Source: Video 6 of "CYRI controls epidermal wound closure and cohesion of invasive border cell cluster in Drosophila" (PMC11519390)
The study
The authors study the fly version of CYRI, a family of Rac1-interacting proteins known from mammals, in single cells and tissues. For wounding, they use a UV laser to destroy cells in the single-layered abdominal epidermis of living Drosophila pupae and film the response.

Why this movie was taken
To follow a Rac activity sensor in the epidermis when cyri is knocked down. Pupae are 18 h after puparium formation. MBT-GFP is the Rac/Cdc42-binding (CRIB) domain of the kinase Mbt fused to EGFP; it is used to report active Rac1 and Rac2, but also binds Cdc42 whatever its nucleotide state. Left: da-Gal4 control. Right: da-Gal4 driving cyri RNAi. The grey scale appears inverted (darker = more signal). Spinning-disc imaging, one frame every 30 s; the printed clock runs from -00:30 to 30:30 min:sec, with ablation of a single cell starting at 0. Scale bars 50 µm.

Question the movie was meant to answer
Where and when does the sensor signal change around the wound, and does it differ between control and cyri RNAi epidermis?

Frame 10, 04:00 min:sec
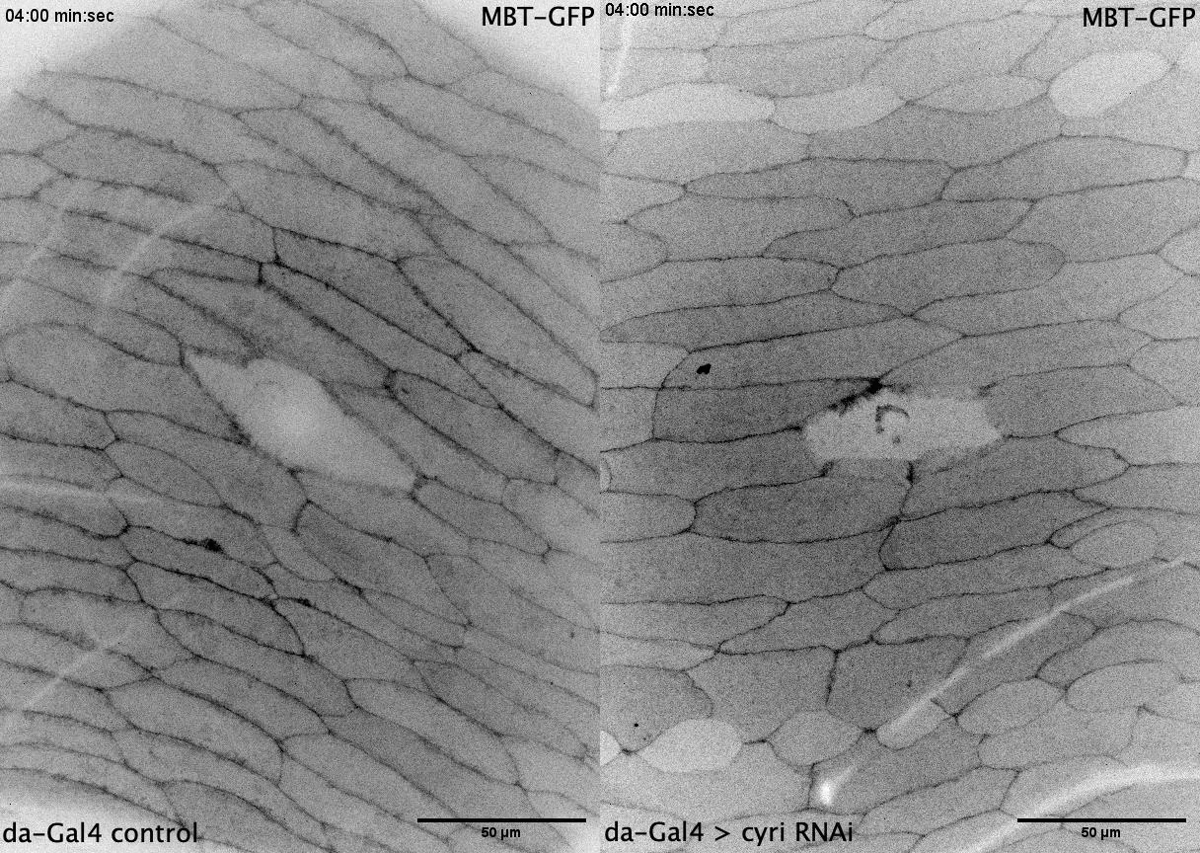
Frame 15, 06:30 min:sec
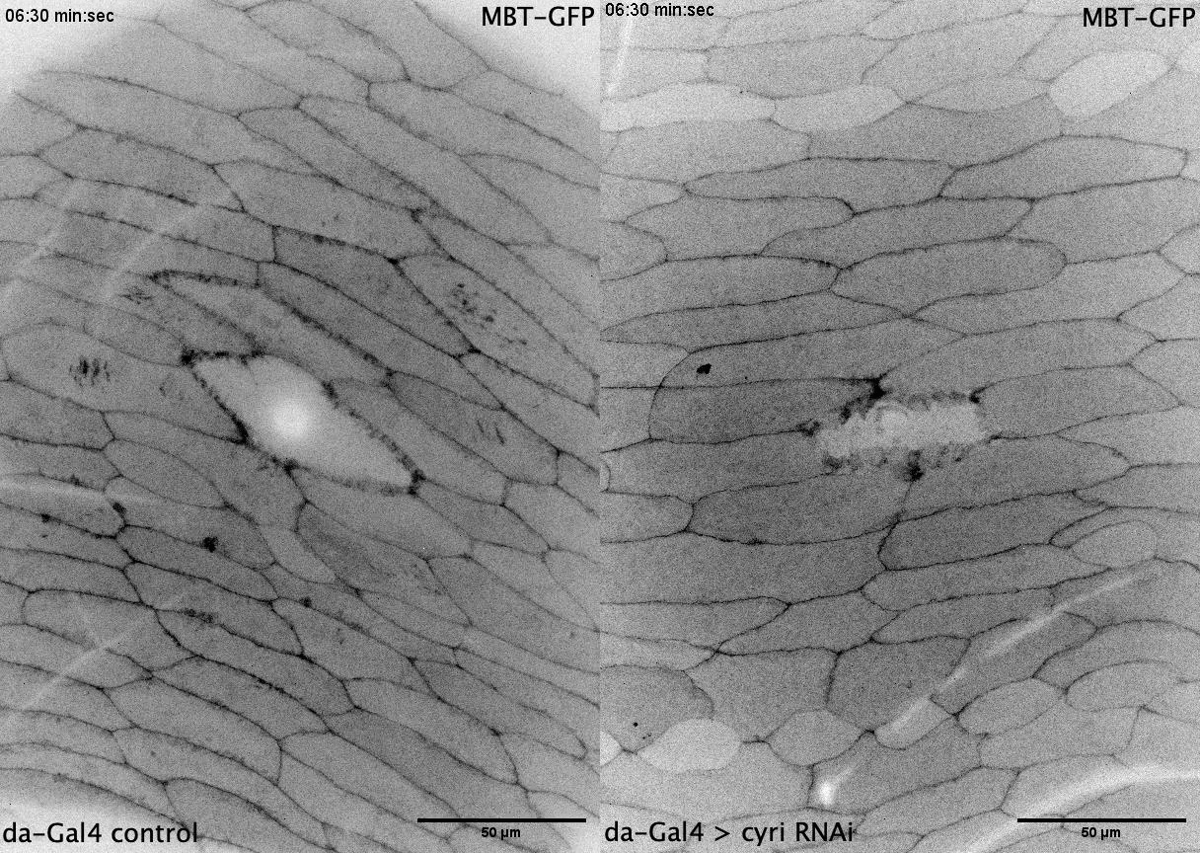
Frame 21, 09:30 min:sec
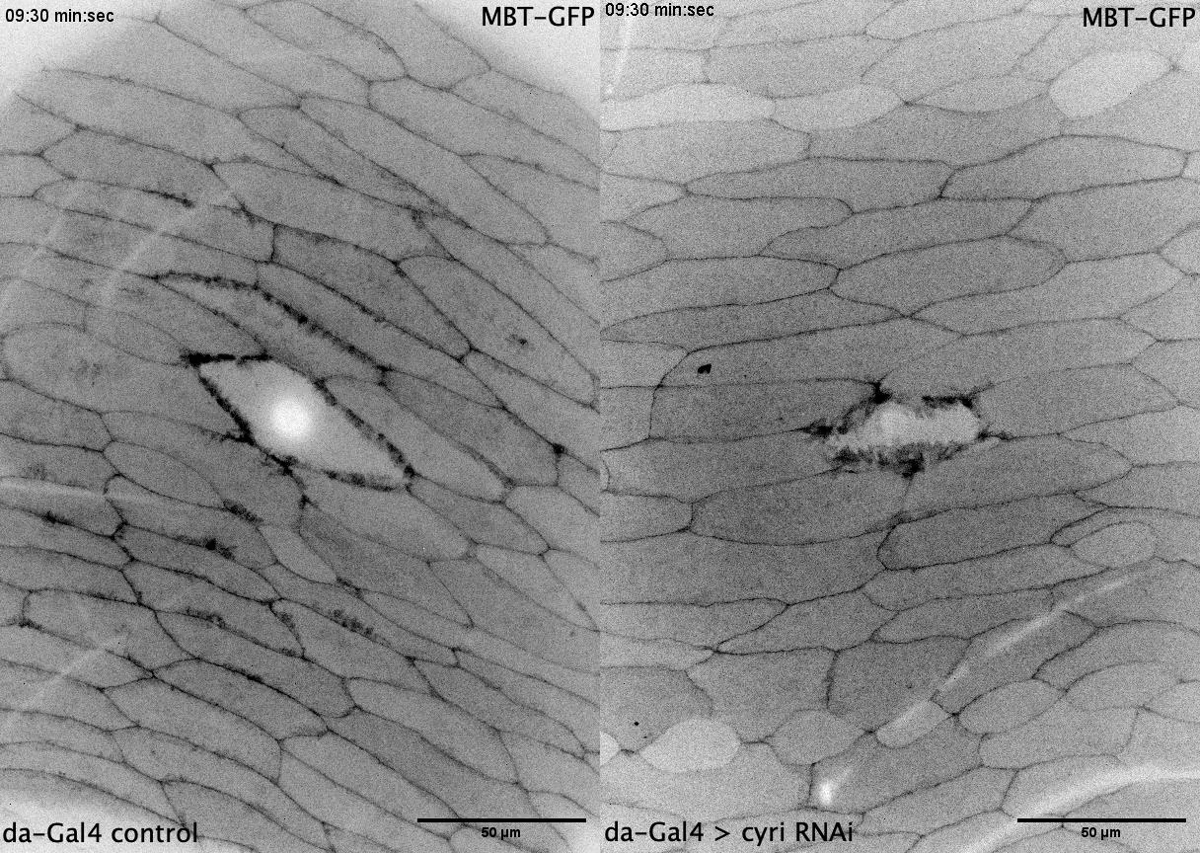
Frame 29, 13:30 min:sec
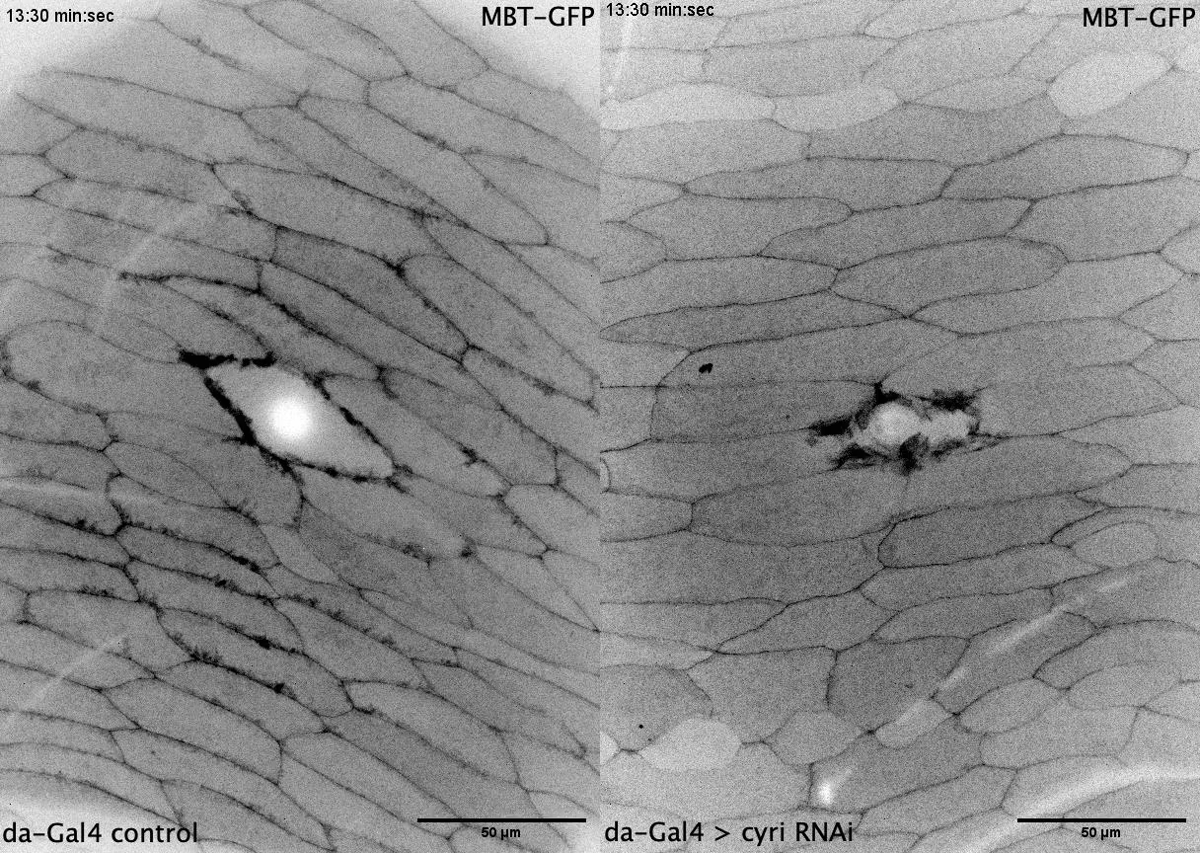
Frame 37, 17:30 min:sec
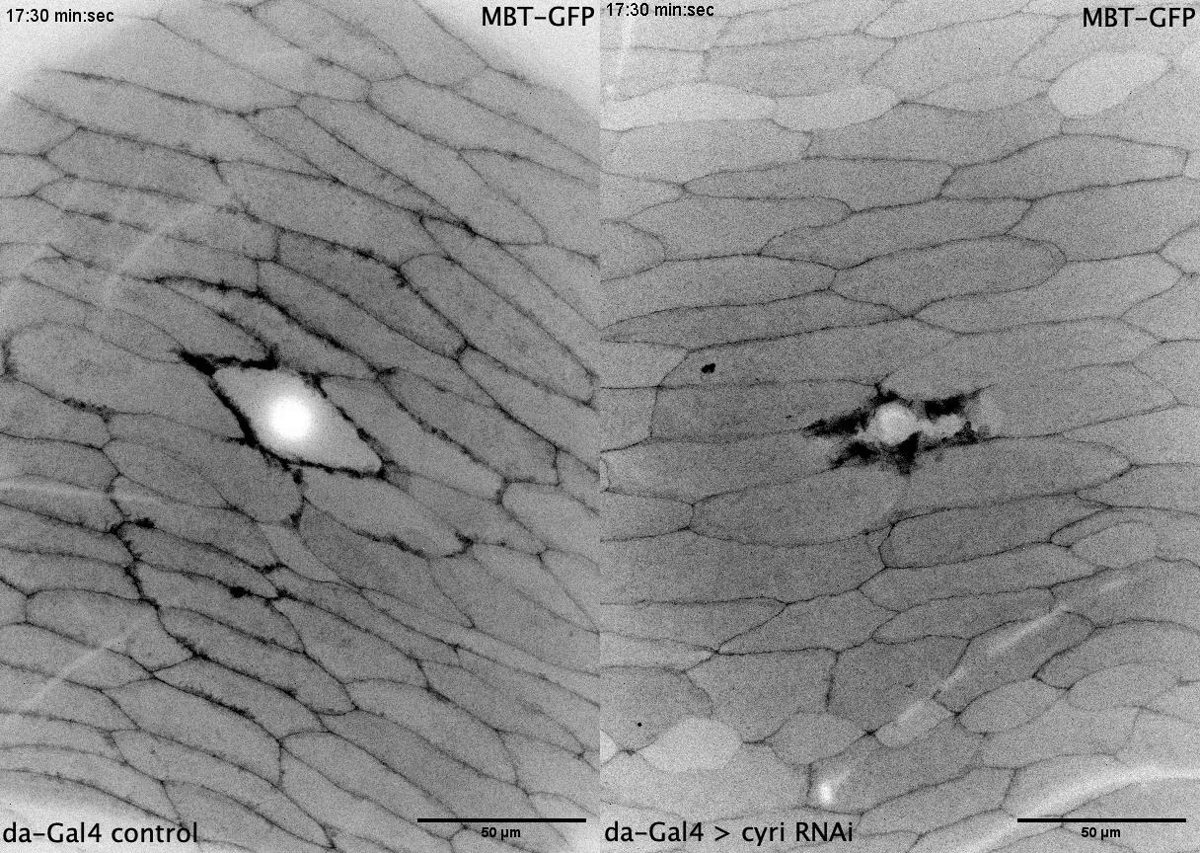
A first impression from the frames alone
Cells many rows away recruit the Rac sensor in brief, moving patches. Seen: intact control cells far from the wound form fringed long borders (about frames 24-31), then enriched end borders (about 32-45), then new clusters elsewhere, while old sites fade. Total distant border signal rises to the end. The pattern flickers from site to site and does not travel as a steady ring. Inference: a tissue-wide excitable Rac state, triggered by calcium, tension or a diffusible signal, and perhaps related to the protrusive behaviour these larval cells show later in metamorphosis. The background predicts only a wound-centred response.

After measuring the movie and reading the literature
Distant unwounded cells light up in shifting patches
In the one control fly pupa filmed, after one skin cell was killed by laser, intact cells up to about 100 micrometres away showed short-lived fringes rich in a Rac/Cdc42 sensor along their borders, mostly on the wound-facing side; delayed distant protrusions had already been reported with other markers, and whether the wound causes these patches is untested here.

The decisive test, an unwounded pupa with this sensor, does not exist in the paper's movies, so what follows is one control animal and its cause is untested.

When one epidermal cell is killed, the expected Rac response is at the wound edge. The first reader saw sensor-rich patches many cells away, and the pixels agree. After an early fall in border contrast at 2-4 min and a pulse at 5-6 min, bright border area 54-74 um from the wound rises from 318 to 570 (e-4 of pixels) between 8 and 12.5 min, dips, and ends near 650, against 351 before wounding. The response reaches about 100 um. Of 142 patches the median duration is 6.5 min; 16 were there at the first frame. Close-ups show comb-like fringes that spread along long borders, gather into dense spots and fade. Movement is narrower than the title says: automated correlation finds it on 3 of 6 hand-picked borders early and none of 6 late. There is no common direction, so "flickers, not a ring" holds for the late patches.

One feature bears on the cause. Control fringes lie mostly on the wound-facing side, upward below the wound (78-85%) and downward above it (70-75%), beyond the small tissue displacement. Fixed polarity would not give both. Against this, the few RNAi fringes above the wound lie on the side away from it (83% of 144 pixels, wide interval; also), and the earliest control interval above the wound includes 50%. The directional reading is therefore confined to the control pupa.

The RNAi panel has few distant fringes; with one animal each this says nothing about CYRI. Abi-GFP and Lifeact movies show no equally clear case by eye, 0 of 2, a weak negative because reporters differ.

The source paper describes only the wound margin. But PMC9076686, in the same model, reports that unwounded cells have very small protrusions, and that after single-cell ablation cells several rows back extend delayed lamellipodia along intact contacts; a calcium wave reaches distal rows within 20 s. The phenomenon is thus known in kind. New here are the Rac/Cdc42 sensor, patch durations, occasional sliding and the far fringe side.

Delayed back-row lamellipodia remain the best reading, at about 0.6. Spontaneous flicker is the main rival; late contrast rises in both panels, so focus may contribute. The sensor binds Cdc42 in either state. An excitable Rac state is not shown: neither refractory period nor recurrence was tested. Unwounded pupae at the same light dose, a membrane marker and mosaic labelling would decide.

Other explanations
1. Spontaneous border flicker unrelated to the wound. For: 16 patches at the first frame, tiny protrusions in unwounded epidermis, onsets throughout, late rise in both panels. Against: 3- to 5-fold patch area, wound-facing side in control. 0.22.
2. Focus drift towards a more protrusive plane. For: LoG variance rises 7.2 to 9.0 (control) and 8.1 to 9.4 (RNAi), a check. Against: neighbouring borders brighten and fade independently; some patches slide. Likely contributes to the slow late rise; 0.08 as the main cause.
3. Undirected tissue-wide excitable Rac state (first reader). For: local start, spread, extinction. Against or missing: threshold, refractory period and recurrence not tested; control fringes are directional. 0.05.
4. Membrane folding or overlap caused by tissue pull. For: tissue moves inward up to 1.9 px. Against: fringes appear when median shift is under 0.5 px, then disappear; no membrane marker to exclude it. 0.05. Tension as the trigger of real protrusions is a separate, open question.

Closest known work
PMC9076686 (opened; same 18 h APF single-cell ablation model): same = delayed lamellipodia in cells several rows back along intact cell-cell contacts, with Swip-1-eGFP and Lifeact, and a calcium wave of 2.2 um/s reaching distal rows within 20 s. Different, and all that is left as new = a Rac/Cdc42 sensor, patch durations, occasional sliding and condensation, and the far fringe side, in one control pupa. Its figures and movies were not viewed, so they may already show these dynamics.
PMC3314956 (opened): later planar-polarised crescent lamellipodia of larval epidermal cells; no wound in the passages read.
PMC5454455 (opened): Rac-dependent basolateral protrusions in pupal notum; no distant wound response in the passages read.
PMC9616804 and PMC10036328: seen in search only.

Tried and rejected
Global drift (<=0.3 px), saturation, repeated frames: not the cause. Common direction of travel: not found; 4-min-lag cross-correlation was too noisy to use. General sliding of patches: rejected, 3 of 6 borders early and 0 of 6 late by automated correlation. First border mask empty through a coding error and one script returned nothing; redone. Near-border side measure mixes fringe with tissue shift; replaced by the far-offset one. Early dip as an outward wave: half-drop 1.5 min near the wound to 2.5-3 min beyond 80 um in control, but about 1 min at nearly every distance in RNAi; one animal each, no wave claimed.

